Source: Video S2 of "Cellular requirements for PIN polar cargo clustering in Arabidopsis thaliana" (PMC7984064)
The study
The authors use confocal and electron microscopy to describe how PIN auxin transporters, which sit unevenly around the cell, are arranged within the plasma membrane of Arabidopsis root cells. They also test which cell structures this arrangement depends on.

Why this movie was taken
It is part of the basic live description of PIN2, before any drug or mutant is tested. It shows root cap and epidermal cells of an untreated 3-day-old seedling root tip, imaged while the root grows. Green is PIN2-GFP, the PIN2 auxin transporter fused to GFP (reporter line PIN2::PIN2-GFP in eir1-4); earlier work reported that PIN2 can gather in clusters in the membrane. There is one panel, taken on a spinning disk microscope with a ×100 oil objective and processed in Imaris. The printed clock (h:min:s) runs from 0:00:00 to 0:13:05 over 100 frames, about 8 s apart if evenly spaced. Scale bar 20 µm. The colour bar beside the clock is labelled Time.

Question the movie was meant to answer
How is PIN2-GFP arranged in the membranes of these cells, and does that arrangement change over minutes in a growing root?

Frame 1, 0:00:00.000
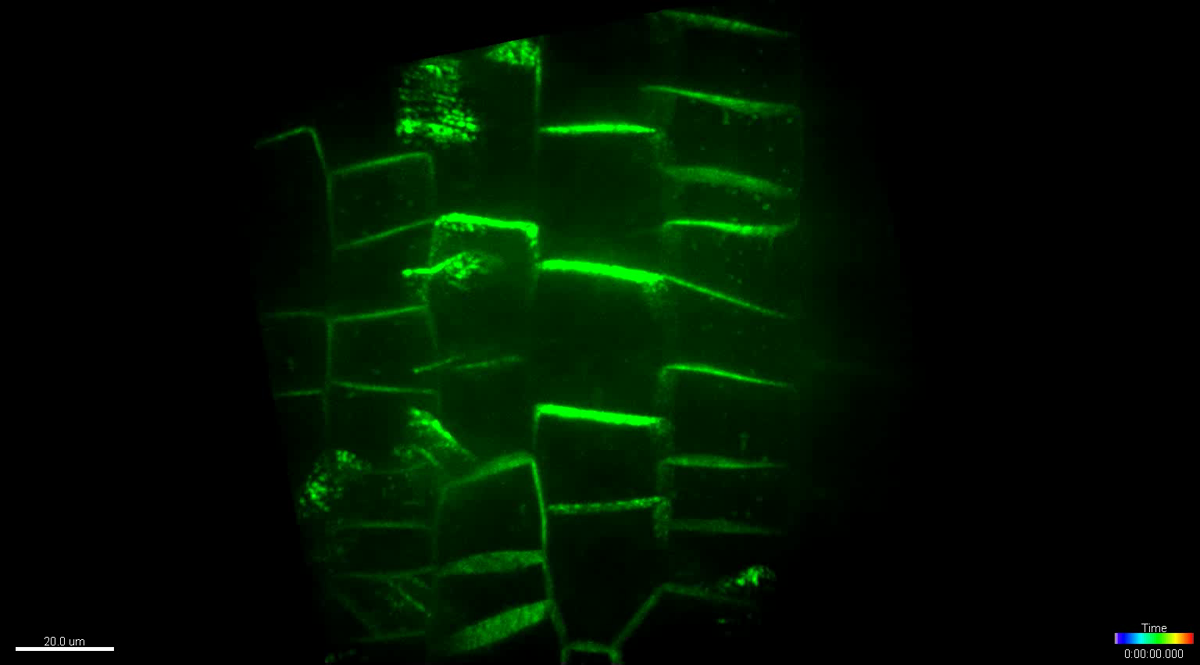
The epidermal and root cap cells at this root tip use PIN2 to pump auxin out across the plasma membrane. From other work, PIN2 sits mainly on the shootward face of these cells and carries auxin from the tip back toward the elongation zone, which supports gravitropic bending. Secretion, endocytosis and recycling maintain this polarity, while slow lateral diffusion (PMC8112251), thought to be aided by clustering and links to the cell wall, keeps PIN2 in place. The movie asks whether its arrangement within the membrane holds over minutes of growth.

PIN2-GFP is already strongly polarised: transverse faces are bright, while most lateral faces are faint. Two abutting membranes cannot be separated here, but in several cells the signal turns the corner and fades down the side walls, so the loaded face is probably the shootward one, with the tip toward the bottom. Where membrane lies nearly face-on, PIN2 resolves into discrete clusters, in one cell aligned in rows across the file. Some edge-on faces look like continuous bands, but the brightest are at the display limit, so clusters could be hidden in them. The row direction may reflect cortical microtubules or wall fibrils, but neither is labelled. Faint dots inside some cells are probably endosomes carrying PIN2. Some membranes cross without meeting, so the image probably combines several depths. Cluster stability cannot be judged from one frame.

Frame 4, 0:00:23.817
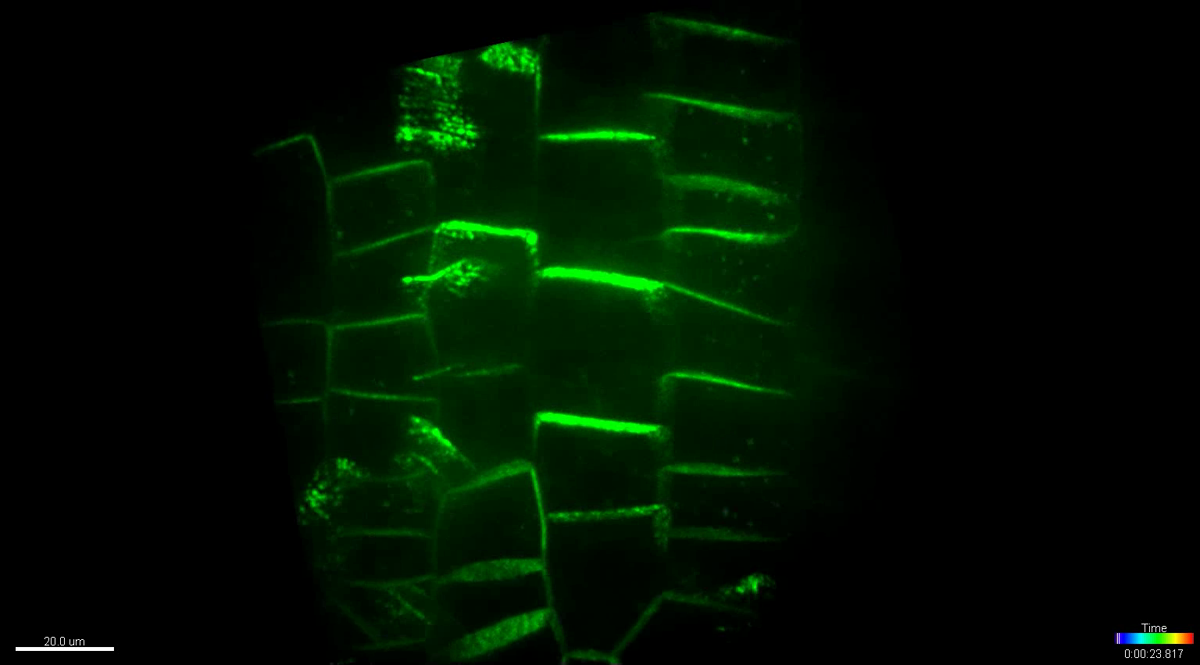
The whole tissue is moving tipward as a nearly rigid block: every cell file advances about 1.5 µm in 24 s, roughly 4 µm/min, while cell outlines barely change. This fits meristem and cap cells being pushed forward by cells elongating farther shootward, outside the field, although the seedling settling or drifting could contribute.

PIN2 travels with its membranes. The loaded transverse faces stay bright, the side walls stay faint, and the face-on clusters keep their broad grouping and row-like alignment. Free diffusion could have blurred features this small within that time, so the clusters are probably confined, perhaps by wall contacts or by the clustering itself, though the movie cannot tell which. Exchange of individual molecules within a cluster would not be visible either.

Some faint interior dots shift or disappear between frames while the membrane pattern persists, which supports their being mobile endosomes, though they may also simply leave the focal plane.

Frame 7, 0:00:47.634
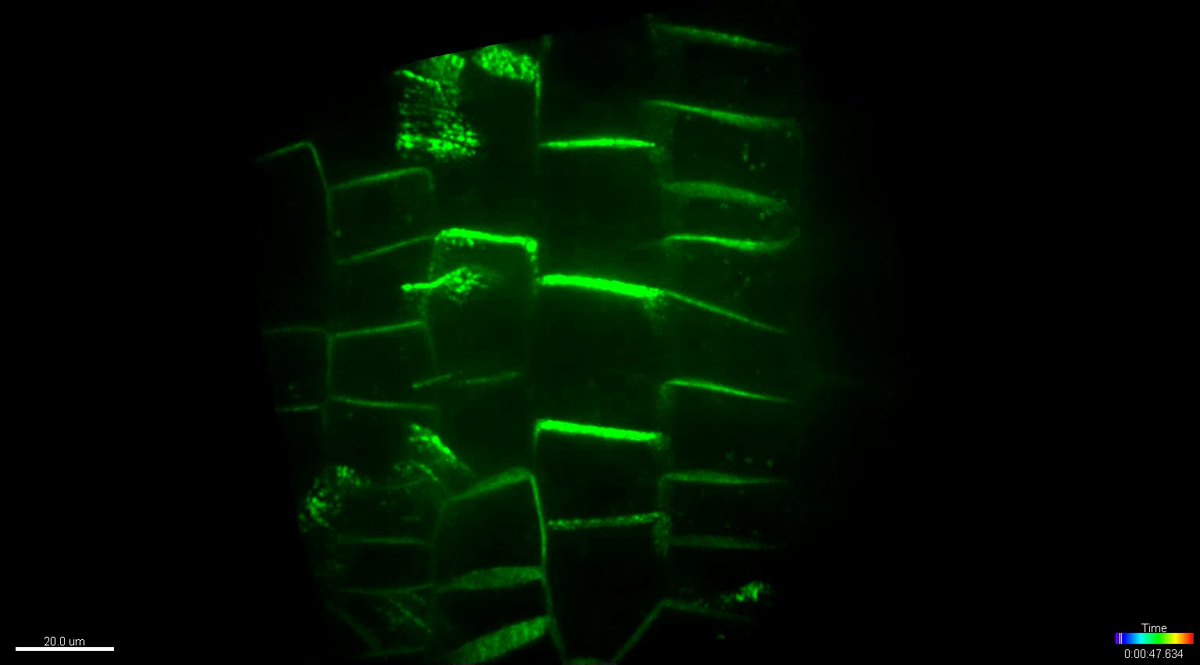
The root keeps pushing its tip cells forward at a near-constant pace: transverse membranes in all files advance about another 1.5 µm in 24 s, again close to 4 µm/min, with little change in cell shape. Steady advance from frame to frame argues against one abrupt settling of the seedling, though slow drift remains possible.

PIN2 polarity and clustering persist through this movement. In the face-on cell at the shootward edge, the dense lower rows remain recognisable, while finer spots farther shootward change somewhat, perhaps because the curved membrane shifts relative to the focal plane. The extra clusters there are mostly membrane carried into view, so they are not evidence of new PIN2 delivery.

Inside cells of the outer file, by contrast, faint PIN2 dots rearrange within seconds, some briefly forming small groups or short streaks. This fits endosomes carried along the cytoskeleton or by cytoplasmic streaming. PIN2 thus appears to have a mobile internal pool beside a much steadier membrane pool, but no fusion or budding is resolved.

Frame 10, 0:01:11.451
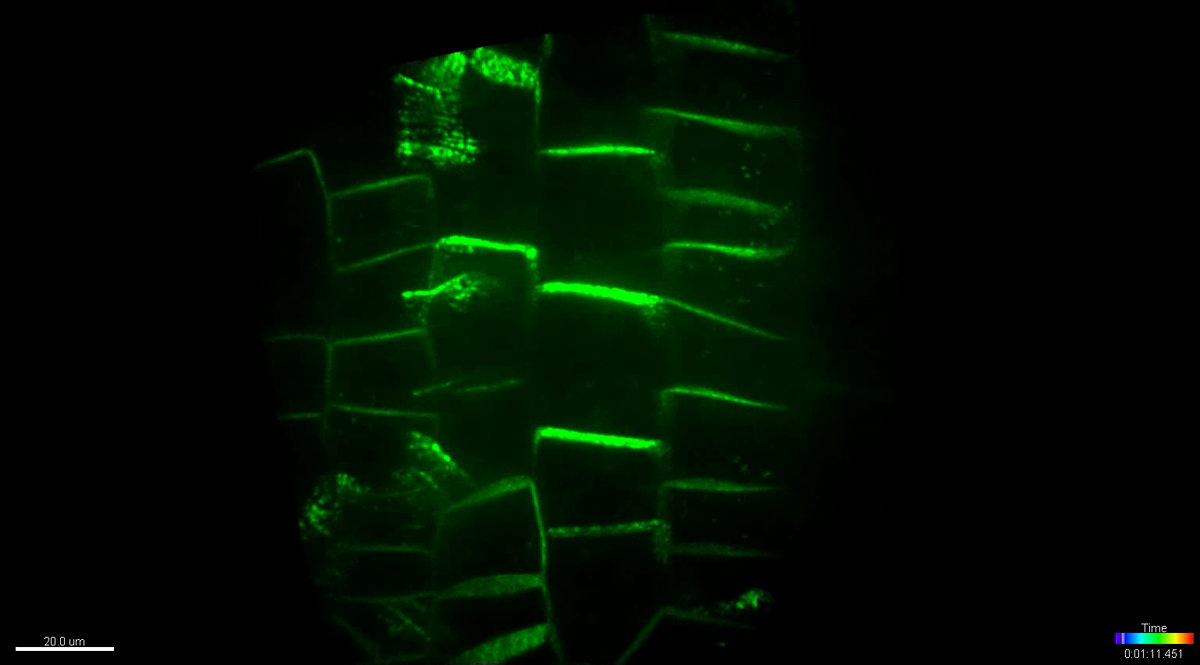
PIN2's membrane pattern is still holding while the root pushes its tip cells forward: transverse faces advance another 1.5 µm or so in 24 s, and any change in the length of a single cell is too small to resolve over that time. The rows in the face-on cell travel with the tissue and keep their broad alignment.

Small spots just inside the bright shootward face of one cell, and a larger spot at its corner, also keep their places relative to that face. Such stability makes them more likely membrane clusters on a tilted or curved surface than free endosomes, though tethered endosomes remain possible. Farther tipward, one edge-on transverse face stays beaded, so PIN2 is not always a continuous band in that view.

In an outer-file cell, the internal PIN2 dots briefly line up as a streak along the root axis, then separate within about 8 s. Endosomes probably moved along a cytoplasmic strand or the cytoskeleton, but individual dots cannot be tracked reliably at this interval.

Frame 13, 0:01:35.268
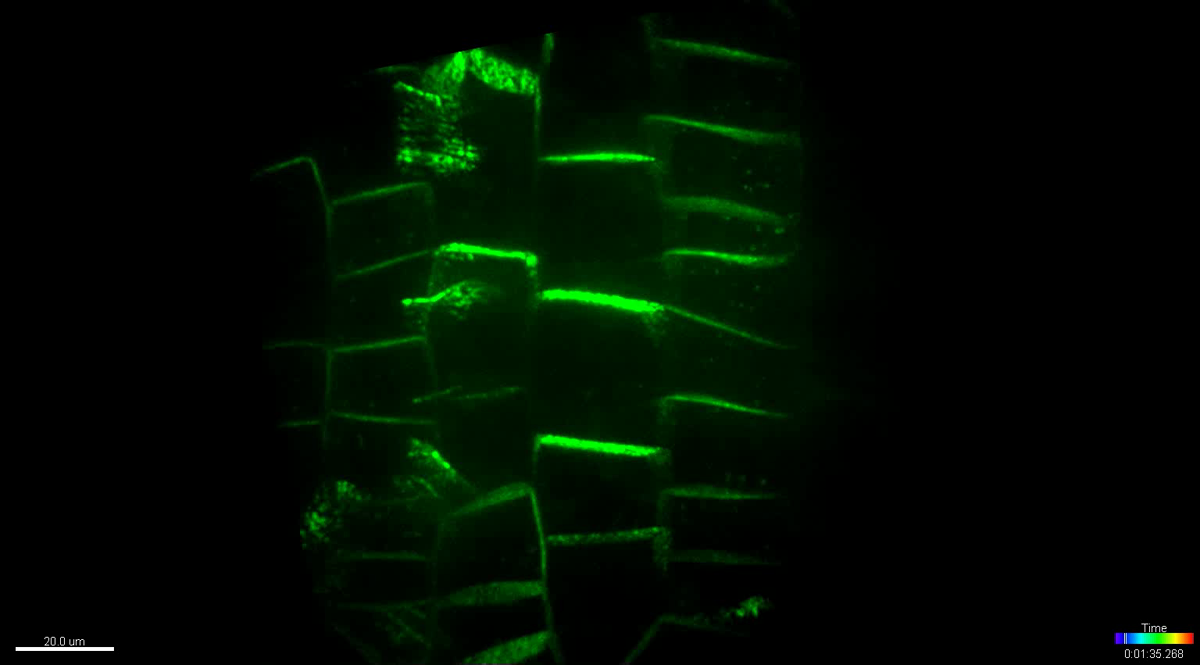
PIN2 still behaves as a steady membrane population carried by the growing root. The transverse faces advance another 1.5 µm tipward, bringing the total to about 6 µm. The block is not quite rigid: since the start, tipward faces have moved slightly faster than shootward ones (about 3.97 against 3.74 µm/min across some 80 µm of root), so the tissue lengthens by nearly 0.3% per minute, while its width hardly changes. Axial growth of the cells themselves is the likeliest cause, at a rate (about 17% per hour) between the 8.6% and 26% per hour measured in other roots 150 and 300 µm from the quiescent centre (PMC10671601). A curved surface turning toward the viewer could add to it. Local expansion is still far too small to drive the advance, which must come mainly from farther shootward.

The spots under one bright shootward face and at its corner have now kept their places for about 95 s, strengthening the case for membrane clusters. The forked patch of clusters just tipward and the beaded transverse face also keep their broad form.

Internal dots in the outer file again rearrange, consistent with mobile endosomes. The patch of clusters near the root cap edge dims along with the rest of the tissue, without losing its pattern.

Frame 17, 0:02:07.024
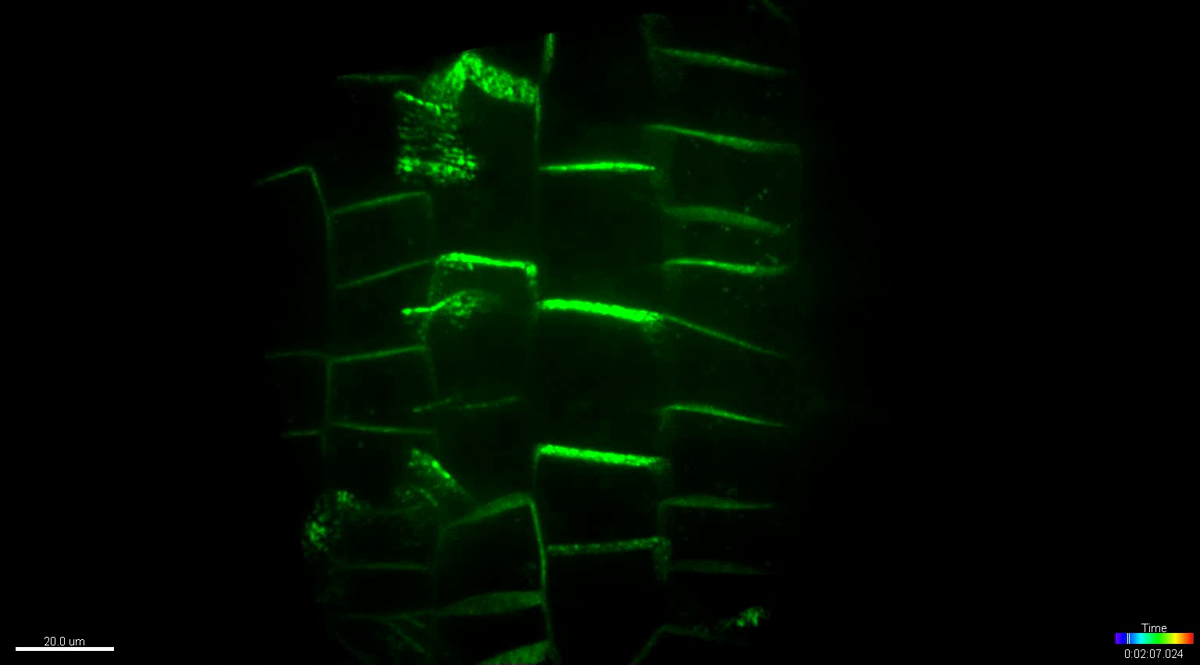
PIN2 keeps its arrangement as growth carries the cells about another 2 µm tipward in 32 s, near 3.7 µm/min and about 8 µm in total. All files advance together, with tipward faces still pulling slowly ahead of shootward ones, so the cells probably continue to lengthen by just under 0.3% per minute. A little more of an outer-file transverse face slides into view at the shootward edge, so its lengthening is not new PIN2 delivery.

The dense rows in the face-on cell, the corner spot and the beaded face remain recognisable. The spots beneath the neighbouring face have now lasted about two minutes, though some are less distinct. Cluster groups thus hold for over a minute, which favours slow exchange or confinement. It does not show that PIN2 is static: in other work, newly made protein replaces only about 11% of membrane PIN2 per hour (PMC3630207), so little turnover would be expected yet, and recycling of the same molecules would be invisible.

In the outer file, the internal dots regroup again and end as a loose oblique chain, consistent with moving endosomes beside this steadier membrane pool.

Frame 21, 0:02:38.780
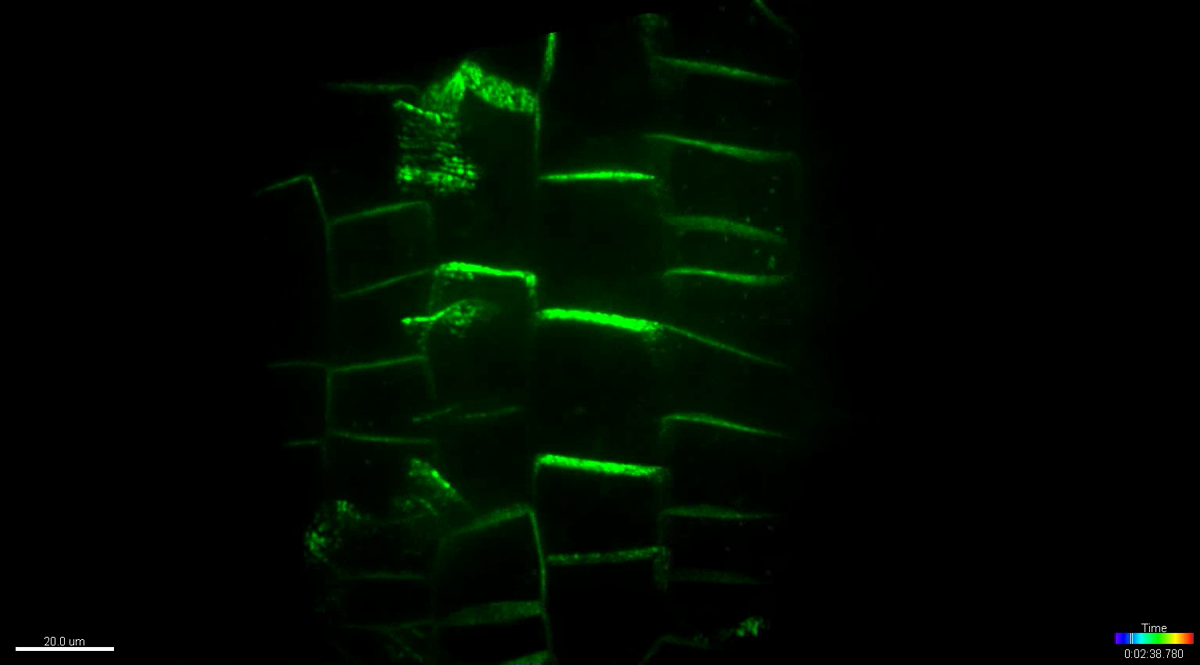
PIN2 remains organised in its membrane while the root keeps growing: all files advance another 2 µm or so tipward in 32 s, about 10 µm in total. The pace has eased slightly since the start, from about 3.9 to 3.7 µm/min, while the faces go on separating slowly. Sustained movement, together with active endosomes, suggests the cluster stability belongs to healthy cells rather than cells arrested by imaging.

The rows in the face-on cell and the corner spot have kept their arrangement. Spots beneath the neighbouring loaded face can still be recognised as a group after more than two and a half minutes, but not one by one. The forked patch just tipward loosens into a more open, ring-like group. PIN2 clusters may be shifting locally there, although a curved membrane sliding through focus would look the same.

In the outer file, the PIN2 dots regroup from a loose oblique chain into a scatter along the outer side of the cell, some close to a transverse face. They probably are endosomes moving through peripheral cytoplasm, but no delivery to that membrane is resolved.

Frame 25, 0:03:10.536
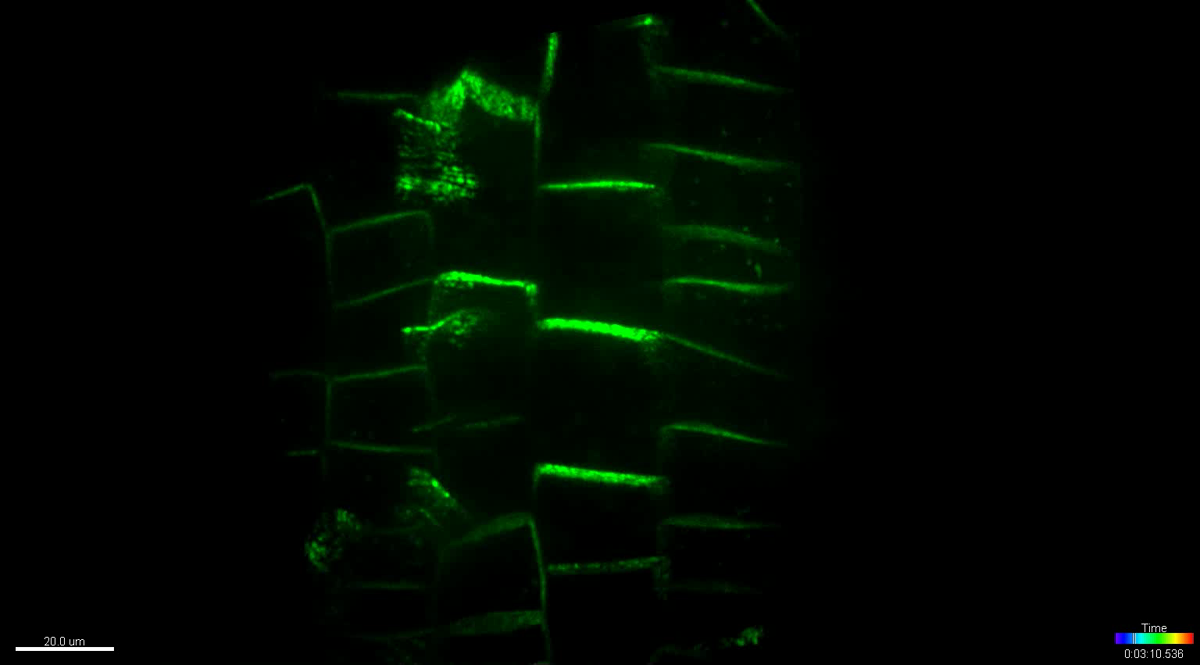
PIN2 still holds its polarised, clustered arrangement while the root carries its cells another 2 µm or so tipward in 32 s, about 12 µm in total. Successive loaded faces continue to draw apart slowly, by about 0.9% since the start, as expected of cells that lengthen as they advance. A bright piece of transverse face that appears in the central file, at the shootward edge, is membrane carried into view rather than new PIN2 delivery.

The dense rows in the face-on cell and the corner spot remain recognisable, as do the spots beneath the neighbouring face. The finer rows and the faint membranes dim gradually with the whole tissue, by about 3% every 8 s. So even and widespread a loss is what bleaching predicts, and removal of PIN2 need not be involved. The forked patch opens further, a change that may be real local rearrangement or an effect of its curved surface.

In the outer file, PIN2 dots regroup and end partly as a short streak just shootward of a transverse face. They are probably endosomes moving along a cytoplasmic strand or the cytoskeleton, with no fusion resolved.

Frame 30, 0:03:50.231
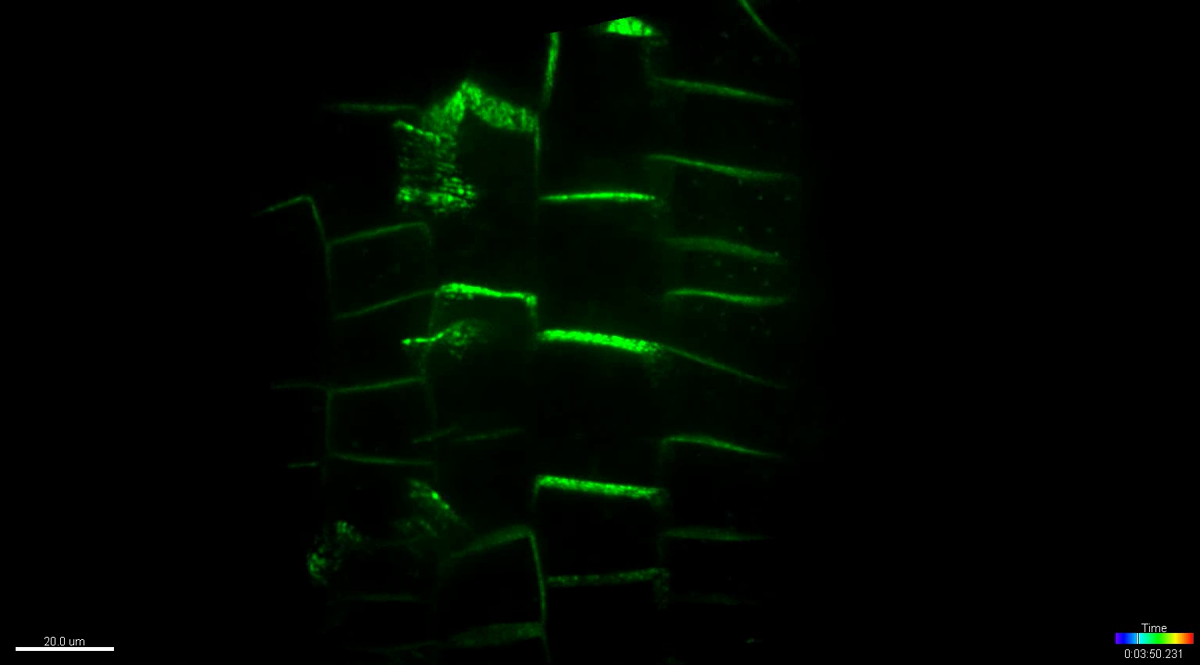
PIN2 keeps its polar, clustered arrangement as growth carries the cells about 2.4 µm tipward in 40 s, roughly 14 µm in total. The advance continues to ease, now near 3.6 µm/min, and the loaded faces still separate by about 0.25% per minute, so the cells keep lengthening while PIN2 holds its place on them.

In the face-on cell the dense clusters and finer side rows match those present at the start, apart from overall dimming. The strongest loaded face in the central file begins to resolve into beads in roughly parallel lines as it fades below the display limit. Its earlier continuous look was therefore at least partly saturation, and the band is probably closely packed clusters on a tilted membrane. The bright, patterned face growing at the shootward edge is still membrane being carried into view.

Toward the tip, the cap-edge patch dims about as much as faces of similar brightness elsewhere, which fits bleaching, and the tipmost patch of the outer file almost vanishes as it nears the edge of view. The outer file's internal streak disperses within about 16 s, leaving fewer, fainter dots. Endosomes may have moved away, but fading could hide them.

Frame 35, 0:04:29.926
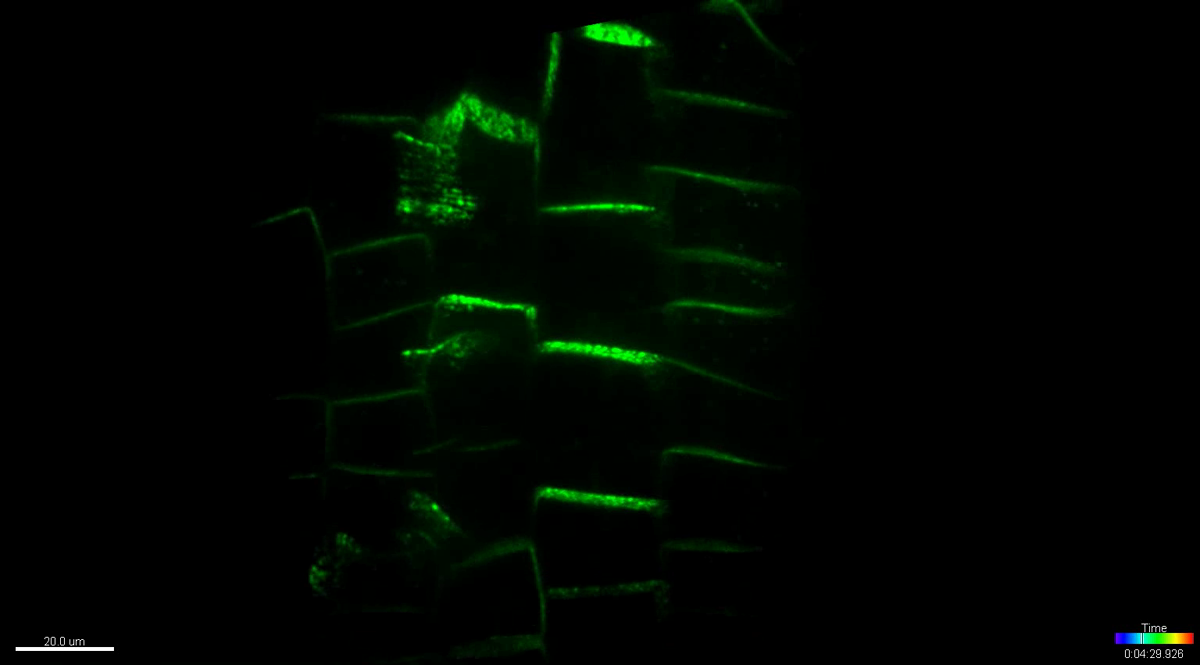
The PIN2 pattern again survives growth: all files move another 2.3 µm or so tipward in 40 s, about 3.5 µm/min and roughly 17 µm in total. The loaded faces keep separating slowly, at about 0.25% per minute, so each pattern rides on cells that are themselves probably lengthening.

The strongest loaded face in the central file keeps its beads in roughly parallel lines throughout, so this texture is a lasting membrane arrangement rather than momentary noise. Packed clusters on a tilted membrane remain the likeliest reading, since the paired membranes of abutting cells normally lie too close to separate here. The dense rows in the face-on cell and the corner spot also persist, as expected if PIN2 is locally confined, although exchange of molecules within clusters would be invisible. The shootward-edge face broadens as growth carries more of it into view.

The cap-edge patch and faint membranes dim while strong faces stay bright. This fits steady bleaching, which pushes the faintest membranes below visibility first, and needs no loss of PIN2 from them. Outer-file dots remain sparse and regroup near transverse faces, consistent with mobile endosomes, but no delivery is resolved.

